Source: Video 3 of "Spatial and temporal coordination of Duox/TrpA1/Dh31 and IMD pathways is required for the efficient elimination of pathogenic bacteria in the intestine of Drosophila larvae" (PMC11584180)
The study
The authors feed third-instar (L3) Drosophila melanogaster larvae food containing fluorescent bacteria, then film the intact, translucent animals to follow the bacteria in the intestine over hours without further feeding.

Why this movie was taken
To follow bacteria and a non-living fluorescent tracer together in the same gut. One control larva (control is usually Canton S) was fed for 1 h with GFP-expressing Bacillus thuringiensis (Bt, an opportunistic bacterium) plus red fluorescent dextran, then put on a glass slide in a wet chamber without food. The main text names Erwinia carotovora (Ecc) instead of Bt for this movie, so the species is uncertain. Green is bacteria (GFP), red is dextran (channel labelled mRFP); overlap looks yellow. Single panel, whole larva; the caption places the anterior end at the bottom right. The printed clock runs from 0 to 5 h 30 min; the methods give one image every 5 min. No scale bar.

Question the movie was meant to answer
Where are the bacteria and the dextran along the larva, and does the position or brightness of either signal change over time?

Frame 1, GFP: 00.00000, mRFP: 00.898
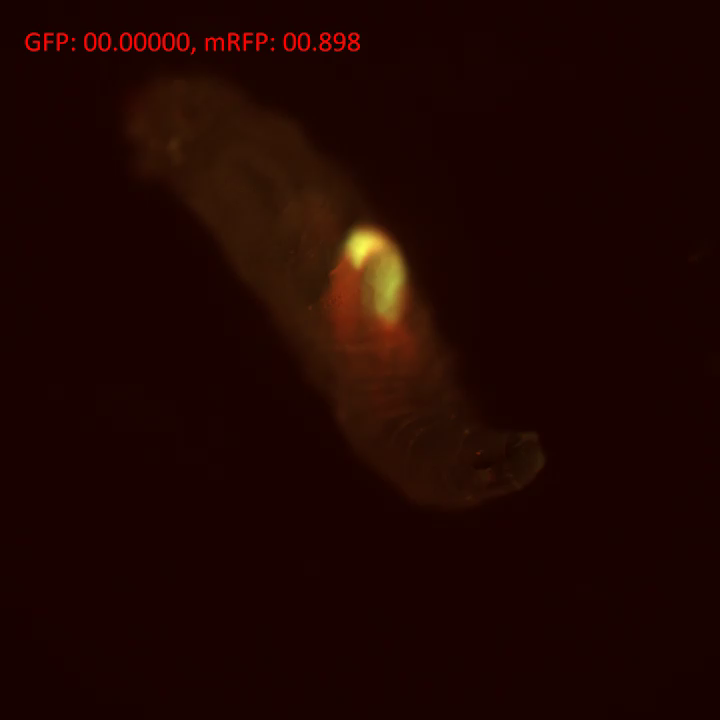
The larval gut is a folded tube: food passes through the foregut and proventriculus into the midgut, where a peritrophic matrix sleeve keeps it off the enterocytes, and then out through the hindgut. Visceral muscle mixes and propels the contents. From other work, enterocytes can answer bacteria with reactive oxygen species and antimicrobial peptides, and enteroendocrine cells can alter gut contractions. GFP reports the ingested bacteria and their fluorescence, though not directly their viability, while dextran, which cannot grow or be killed, follows the luminal contents. With no new food arriving, the movie tests whether bacteria and tracer travel on, stay put or fade, together or separately.

After the 1 h meal, the gut already holds both in one place: a bent, hook-shaped stretch at mid-body, probably anterior midgut folding back on itself. GFP is concentrated there and overlaps dextran, most intensely at the bend, so the bacteria are packed in the lumen with the tracer. Dextran without obvious GFP extends weakly beside and anterior to this loop, perhaps from neighbouring gut folds, although scattered light could contribute. The posterior body has almost no signal, so little labelled food has visibly reached the hindgut. One frame cannot tell retention from a meal still in transit.

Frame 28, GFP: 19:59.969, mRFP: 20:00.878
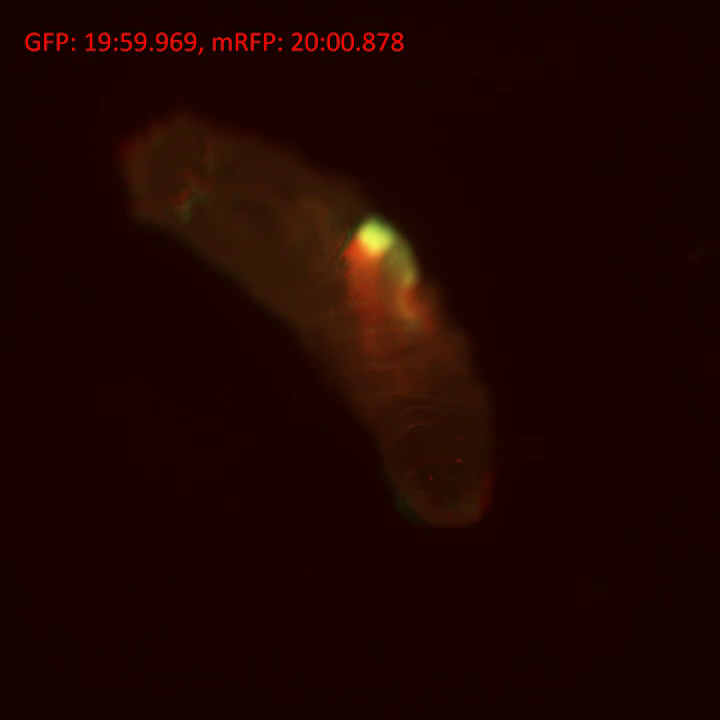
Over the first 20 min the gut repeatedly reshapes its contents without sending them on. The GFP-labelled bacteria filled the bend and the limb next to it at the start. That labelled stretch has since shortened and changed outline from one image to the next, and the bacteria are now brightest in a compact mass at the bend, with a fainter tail. Dextran stays in the two limbs flanking them and shows more clearly where GFP has receded, so tracer and bacteria are not distributed identically. Visceral muscle contractions probably squeeze the lumen, while the larva's own bending and head retraction also shift the loop. Images 5 min apart cannot resolve single contractions.

Neither signal has advanced into the posterior body, which favours retention, though slow transit remains possible. The larva moved in the 0.9 s between the GFP and mRFP exposures, so the apparent separation of the two at the bend is partly misregistration. Less GFP in the tail may reflect displacement or tilt rather than bacterial death.

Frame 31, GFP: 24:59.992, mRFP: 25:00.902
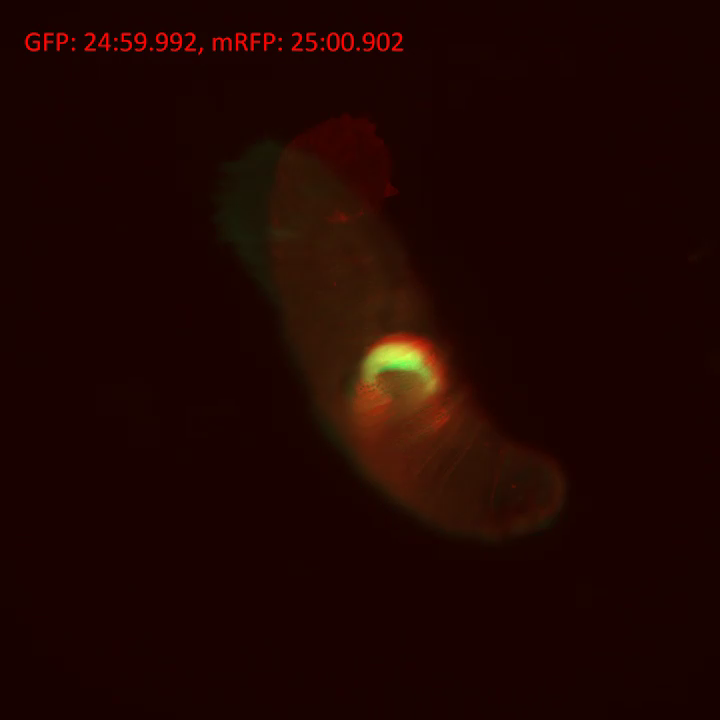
The gut still holds the bacteria in the same bend, and the compact mass seen at 20 min was a passing configuration. GFP now lies as a continuous bright arch over the bend and into the start of both limbs, with dextran still extending anteriorly from them. Five minutes is short for bacterial growth to explain this, so the existing bacteria were probably redistributed by gut contractions, or the loop turned so that more of it is visible. This weakens bacterial death as the reason for the earlier faint tail.

The larva has bent sharply and drawn in its anterior half, bringing the loop closer to the head. The whole loop probably shifted within the body cavity, rather than its contents flowing backward. The posterior gut still shows no clear GFP or dextran, again favouring retention. The dextran rim outside the arch matches the body's swing between exposures, so it is not evidence of a separate layer or leakage.

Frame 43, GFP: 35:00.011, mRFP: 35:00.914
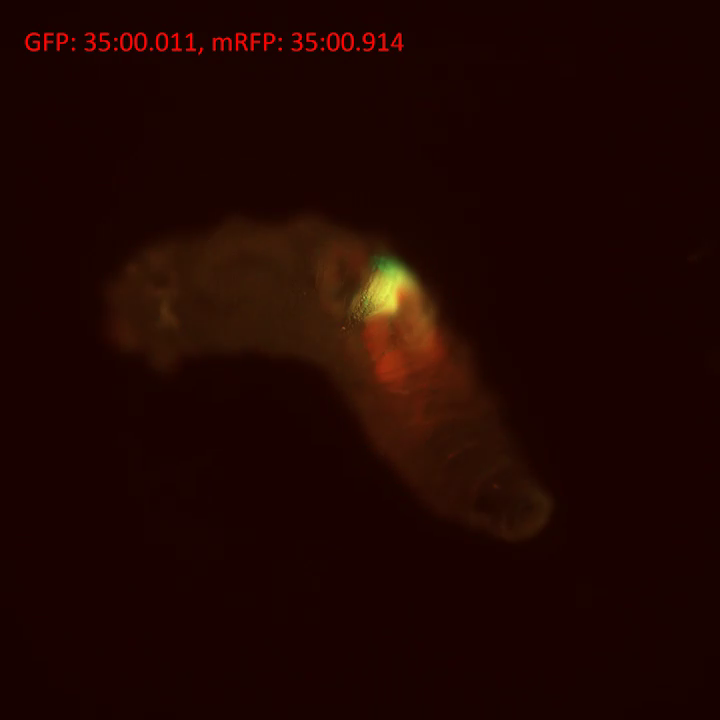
The gut keeps the bacteria at the posterior turn of the loop, while dextran also occupies the limbs on its head side. By 30 min GFP has reshaped from the arch into a thick mass at the bend with short, fainter extensions into the limbs, and at 35 min it still fills the bend. Total GFP is about as high as at the start, so the bacteria have been rearranged and no loss is yet detectable. The larva moved between exposures at 30 min, making the bacteria look free of tracer. At 35 min the body outlines nearly match and most of the GFP overlaps dextran, so the bacteria share the lumen with it.

The limbs, by contrast, hold dextran with little GFP. This strengthens the earlier view that the two are distributed differently, beyond misregistration. Bacteria may be packed or held at the bend while soluble tracer spreads more freely; dextran-rich food swallowed separately is another possibility.

The posterior gut remains without clear signal even as the larva swings its hind body, so body movement is not driving the meal onward. Local contraction, perhaps aided by enteroendocrine peptides, could hold it, but no constriction is resolved.

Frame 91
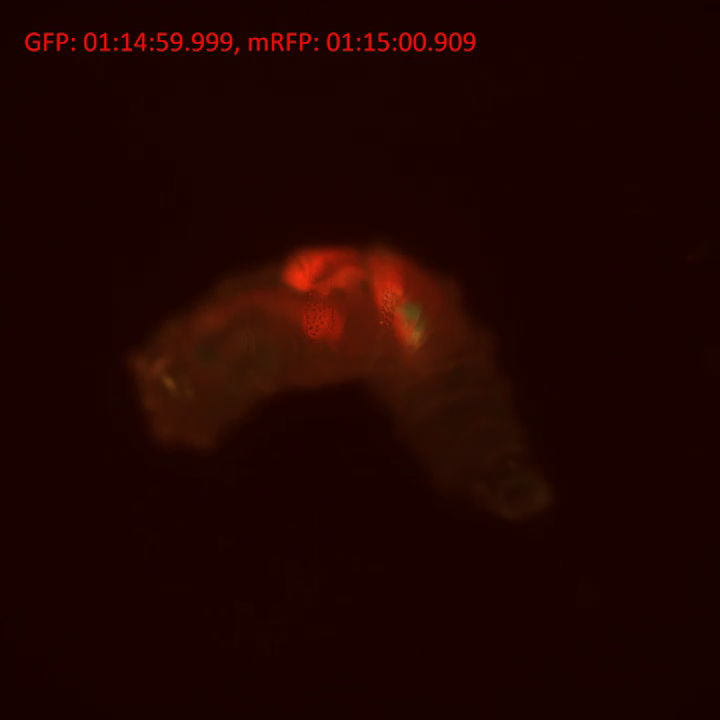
The gut now moves the tracer past the bacteria, so the retention inferred earlier no longer applies to the meal as a whole. From 40 min dextran appears in a loop just posterior to the GFP-filled limb. That loop brightens through 65 min, and by 75 min dextran occupies several folds, with a weak streak running farther toward the tail. Peristalsis probably carries soluble tracer onward. Its brightening could reflect accumulation, water uptake by the gut, or a loop turned nearer the surface.

The bacteria stay behind. GFP draws out along the anterior limb at 40–45 min, spans the bend again as a dimmer arch at 50 min, and from 55 min lies along the limb. Total GFP holds near its starting level through 45 min, has lost about a third by 50 min and three quarters by 65 min, and is below a tenth, in a small weak patch, by 70–75 min. The dextran-rich loop carries only a faint GFP-channel copy in near-constant proportion to dextran, probably spillover and not bacteria. Onward transport therefore does not readily explain the loss. Killing and lysis by reactive oxygen species or antimicrobial peptides are plausible, but acid quenching of GFP or a deeper gut position could also dim it. Bleaching fits poorly, because evenly spaced exposures left GFP almost unchanged for 45 min. A selective barrier that blocks bacteria but passes dextran would fit: in other larvae a narrow, bent junction ahead of the acidic midgut appears to act as a valve (PMC2933646), though no constriction is resolved here.

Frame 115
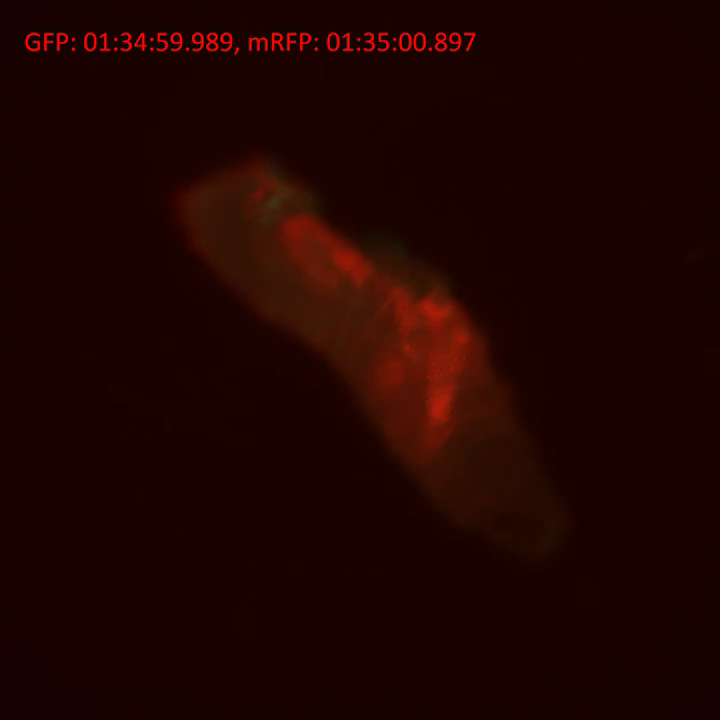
The gut keeps sending tracer toward the tail while the last visible bacterial signal disappears from the anterior limb. The weak posterior streak of 75 min becomes a hairpin of dextran-filled gut by 85 min, sharper at 90 min. At 95 min, with the larva straightened, a thick dextran-filled segment lies close to the posterior end. Peristalsis has probably carried tracer into the posterior midgut; entry into the hindgut is not certain. The anterior folds still hold dextran, so the meal is spreading rather than moving as one plug.

The small GFP patch shrinks to a faint overlap with dextran by 80–85 min and is not distinguishable by 90 min. Dextran stays bright in that limb, which weakens a deeper gut position as the explanation, and no GFP appears downstream beyond the faint signal that follows dextran. Local killing and lysis fit better. Acid quenching remains possible, but in other larvae the anterior midgut is near neutral and only the stretch after it is strongly acidic, about pH 2 (PMC4890030), so the labelled limb would have to lie in that stretch or receive acid from it. The faint GFP-channel edges at 90 and 95 min are autofluorescence displaced by movement between exposures, not relocated bacteria.

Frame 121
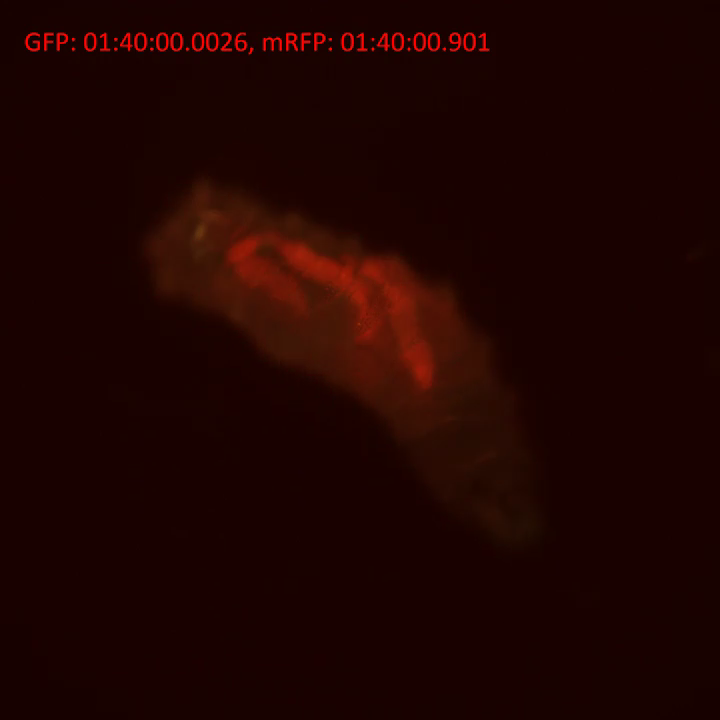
The gut still carries tracer in its posterior folds, but the dextran has not clearly advanced over these 5 min. The thick segment near the tail at 95 min now resolves into two limbs joined by a posterior turn, so it was probably the same hairpin seen with its limbs overlapping. One limb now runs almost continuously into the mid-body folds. Body bending could have opened the loop to view, or peristalsis could have refilled the earlier gap. A hairpin short of the body end fits posterior midgut better than hindgut.

The bacteria remain undetectable along this dextran-filled gut, even though the larva held stiller between exposures and the two channels align well. That strengthens the case for loss of bacterial fluorescence without downstream transport, but does not separate killing from quenching. The small spot behind the hairpin appears in both channels and is probably autofluorescent posterior spiracle or trachea, though a trace of hindgut content cannot be excluded.

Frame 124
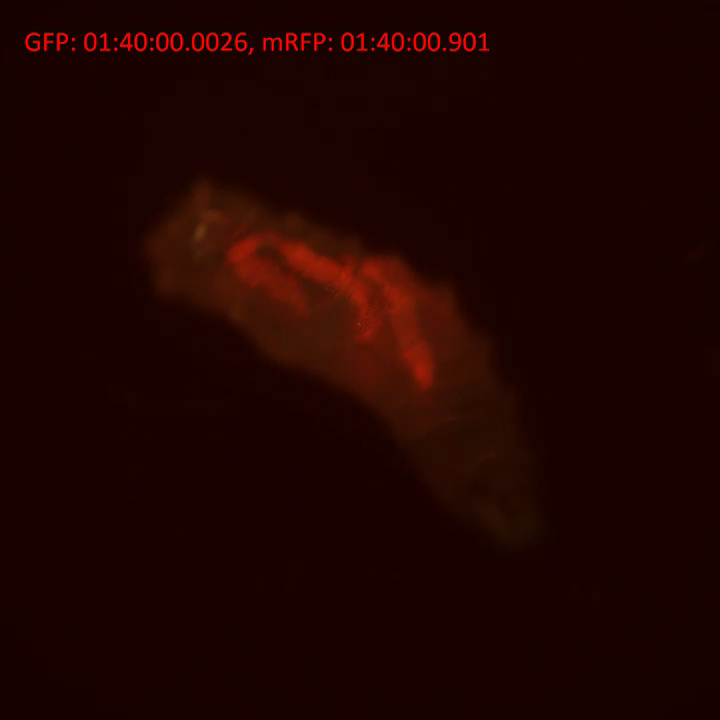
The larva, its gut and both labels are unchanged because the printed clock still reads 1 h 40 min: this is the same exposure shown again, not a new time point. The identical dextran pattern in the anterior limb and posterior hairpin therefore says nothing about whether peristalsis has paused, and the continued absence of bacterial GFP along the dextran-filled gut adds no independent evidence for killing over quenching. The next exposure with a later clock time is needed to test whether the tracer moves on and whether any GFP-labelled bacteria reappear.

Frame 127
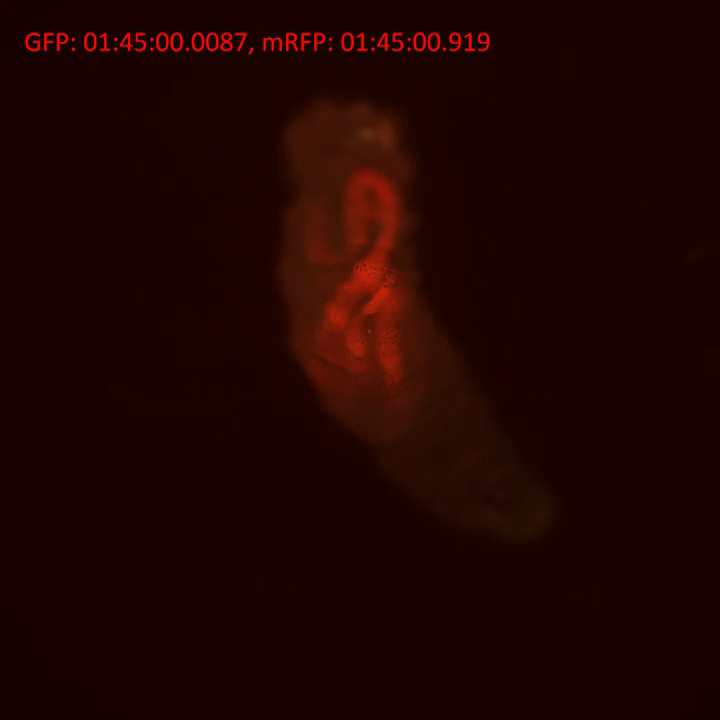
The gut now holds tracer in what looks like one more fold beyond the posterior hairpin. At 1 h 40 min the hairpin's far limb faded out at mid-body. Now a weaker dextran-filled stretch curves beside that limb and turns back toward the tail. Peristalsis may have pushed dilute tracer into the next part of the posterior midgut, but the larva has swung its hind body and shortened the hairpin, so a previously hidden or deeper fold could simply have come into view. The dextran-filled anterior folds are now bunched together, probably by body shortening rather than backward flow.

The bacteria remain undetectable in every dextran-filled fold, including the newly visible one, which again argues against downstream transport of fluorescent cells. A tiny mid-body speck present at both times could be residual bacteria or autofluorescent debris. The dark dots crossing the dextran in bands are probably cuticular denticles silhouetted against it, not bacterial clumps.

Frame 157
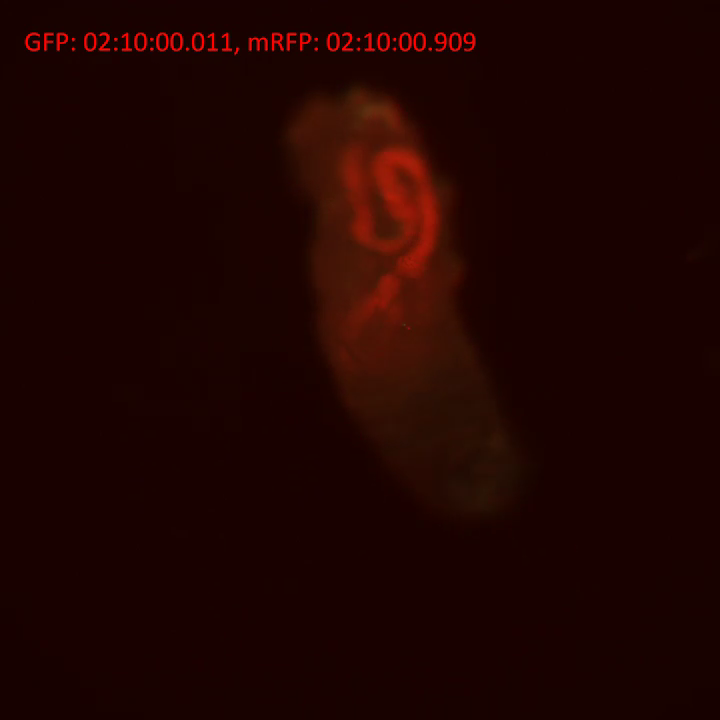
The gut is now emptying its anterior folds into the posterior coil, so the tracer is being transported and not just spreading. The weak extra fold of 1 h 45 min becomes a clear U by 1 h 50 min and brightens until, at 2 h 10 min, it forms part of a spiral with a limb turning back toward the tail. That confirms a newly filled stretch of gut, probably posterior midgut. Meanwhile the mid-body folds dim, most clearly from 2 h, to a short strand. Bleaching alone cannot explain opposite changes in the two regions. Peristalsis is the likely driver, and water absorption may concentrate the dextran. The gaps between filled segments, one in the U at 2 h and another ahead of the coil now, could be contractions, but movement or overlying tissue could also produce them.

The bacteria reappear neither in the emptied folds nor in the coil, so bright dextran was not simply masking them. In other larvae the posterior midgut is alkaline, about pH 9.5 (PMC4890030), so bacteria merely dimmed by acid would be expected to regain some GFP if they had travelled here with the tracer. None does, which weakens reversible quenching, although bacteria left upstream or GFP destroyed by acid would look the same. The persistent mid-body speck now seems to appear in both channels, favouring autofluorescent debris.

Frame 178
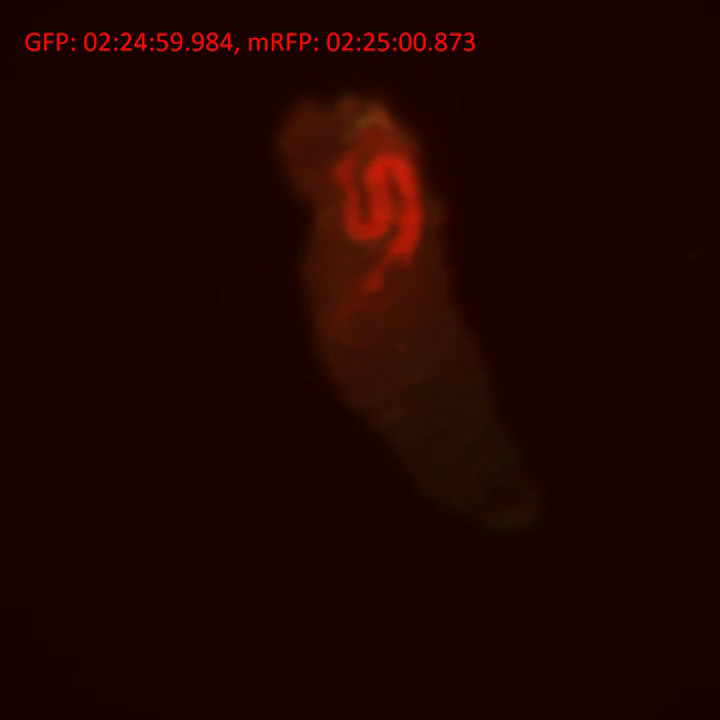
The gut is still draining tracer from its mid-body folds into the posterior coil, where the meal is becoming concentrated. The forked strand at 2 h 10 min fades by 2 h 20 min and is now a thin neck with a small swelling leading into the coil, whose limbs look thicker and brighter. Peristalsis, probably with water absorption, would explain this, although tighter packing of the limbs adds to the brightness. The coil changes from an open ring at 2 h 15 min to a compact S by 2 h 20 min, so the gut remains mobile as the larva stretches its anterior body. The gap ahead of the coil had closed by 2 h 15 min, so it was not a lasting block; a passing contraction or overlying tissue would fit.

The limb nearest the tail has an uneven outline, perhaps from local contractions. A faint dextran haze lies beyond it, but no distinct hindgut filling is resolved. Bacterial GFP remains undetectable throughout, which adds no new evidence on killing versus quenching.

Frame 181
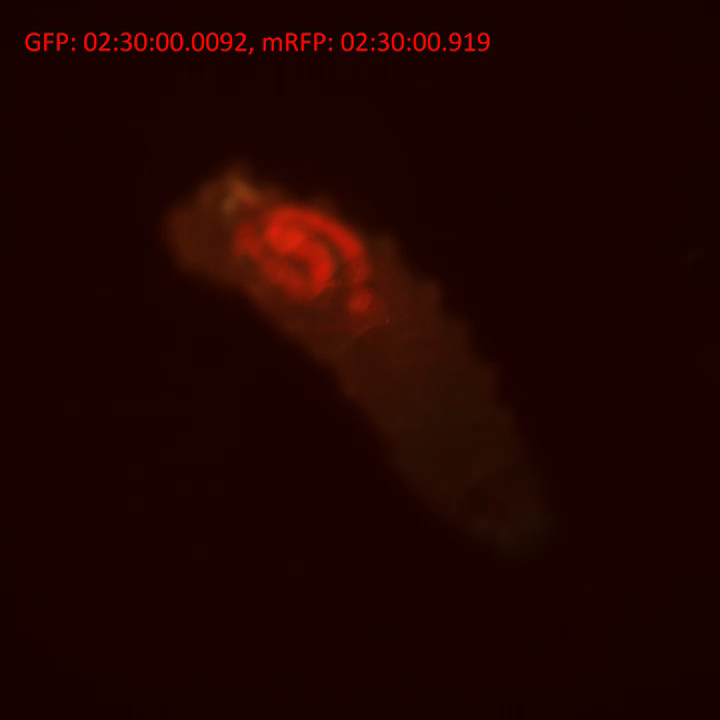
The gut keeps nearly all of the visible tracer in its posterior coil, which has rearranged from an open S into a tighter spiral with overlapping limbs. The outer limb, bright up to its anterior end at 2 h 25 min, now tapers and dims there. The neck and swelling ahead of it have become a rounded dextran bead, joined to the limb only by weak signal. Peristalsis may have squeezed tracer from this end deeper into the coil, with a local contraction pinching off the bead, but a tilted loop would look similar. The faint dextran strand farther anterior is no longer distinct, consistent with continued drainage.

The coil's new shape also reflects body movement: the hind body has swung and the mid-body speck now lies closer to the bead, probably because the body wall shortened there. No dextran-filled hindgut is resolved.

Bacterial GFP has not returned in any fold. The pale patch near the tail moves with the body end and is probably spiracle autofluorescence, not arriving bacteria.

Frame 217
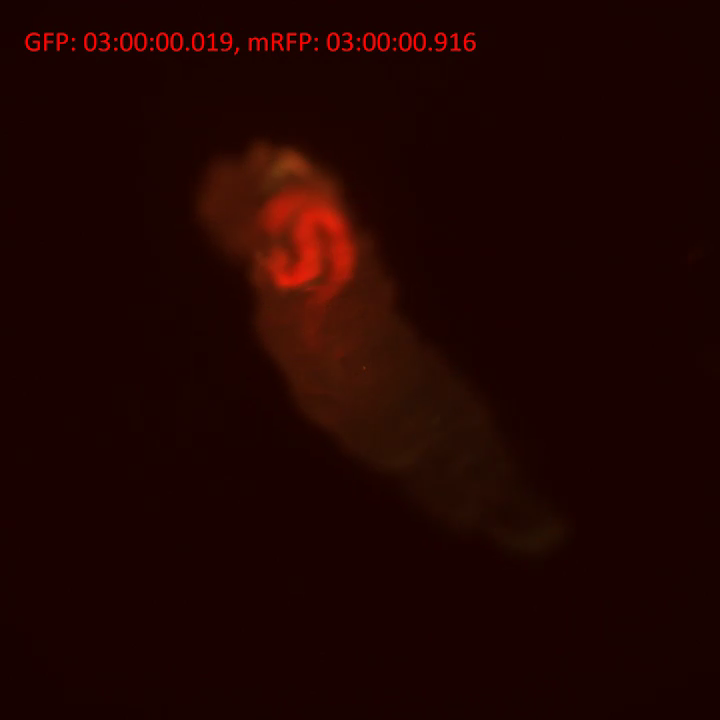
The gut now holds the dextran in its posterior coil instead of passing it visibly onward, while continuing to knead it. The coil opens from the tight spiral into a clear loop with an S-shaped inner limb by 2 h 45 min. By 3 h it is compact again, with the inner limb thick and bright. Visceral muscle contractions, helped by body bending, probably cause this reshaping; water absorption or closer packing could add brightness.

The bead at 2 h 30 min was a passing configuration: by 2 h 40 min dextran runs from the outer limb into a short tail toward the head, so I read drainage too readily from the missing strand. That tail is only a weak streak by 3 h, consistent with slow clearance. With no new food pushing from behind, onward transit may simply have slowed; no hindgut filling is resolved.

Bacterial GFP does not return. The pale structure behind the coil appears as fine curved lines at 2 h 40 min, supporting tracheal or spiracular autofluorescence.

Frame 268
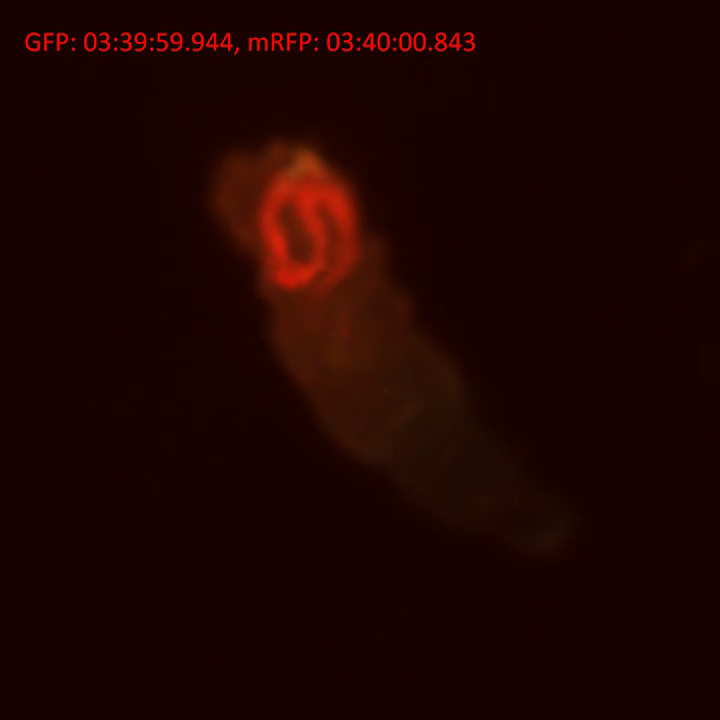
The gut still retains the dextran in its posterior coil, but spreads it more evenly along the limbs. The thick S-shaped inner limb of 3 h opens into an almost continuous oval by 3 h 10 min. It tightens into a spiral at 3 h 20 min, then opens again from 3 h 25 min. Visceral muscle contractions probably shuttle the contents and fill the earlier gap between inner and outer limbs, although loops overlapping in projection could also appear joined. The larva keeps much the same posture, so gross body bending is a less likely cause than in earlier intervals.

The streak leading toward the head fades to a faint trace, supporting slow clearance of the upstream gut. The coil now lies closer to the tail, but as a whole loop, so this displacement is not evidence of luminal transit; no hindgut filling is resolved.

Bacterial GFP remains undetectable. Its loss has therefore lasted about two hours while the tracer persists, making a brief masking effect unlikely; this persistence alone still does not separate killing from quenching.

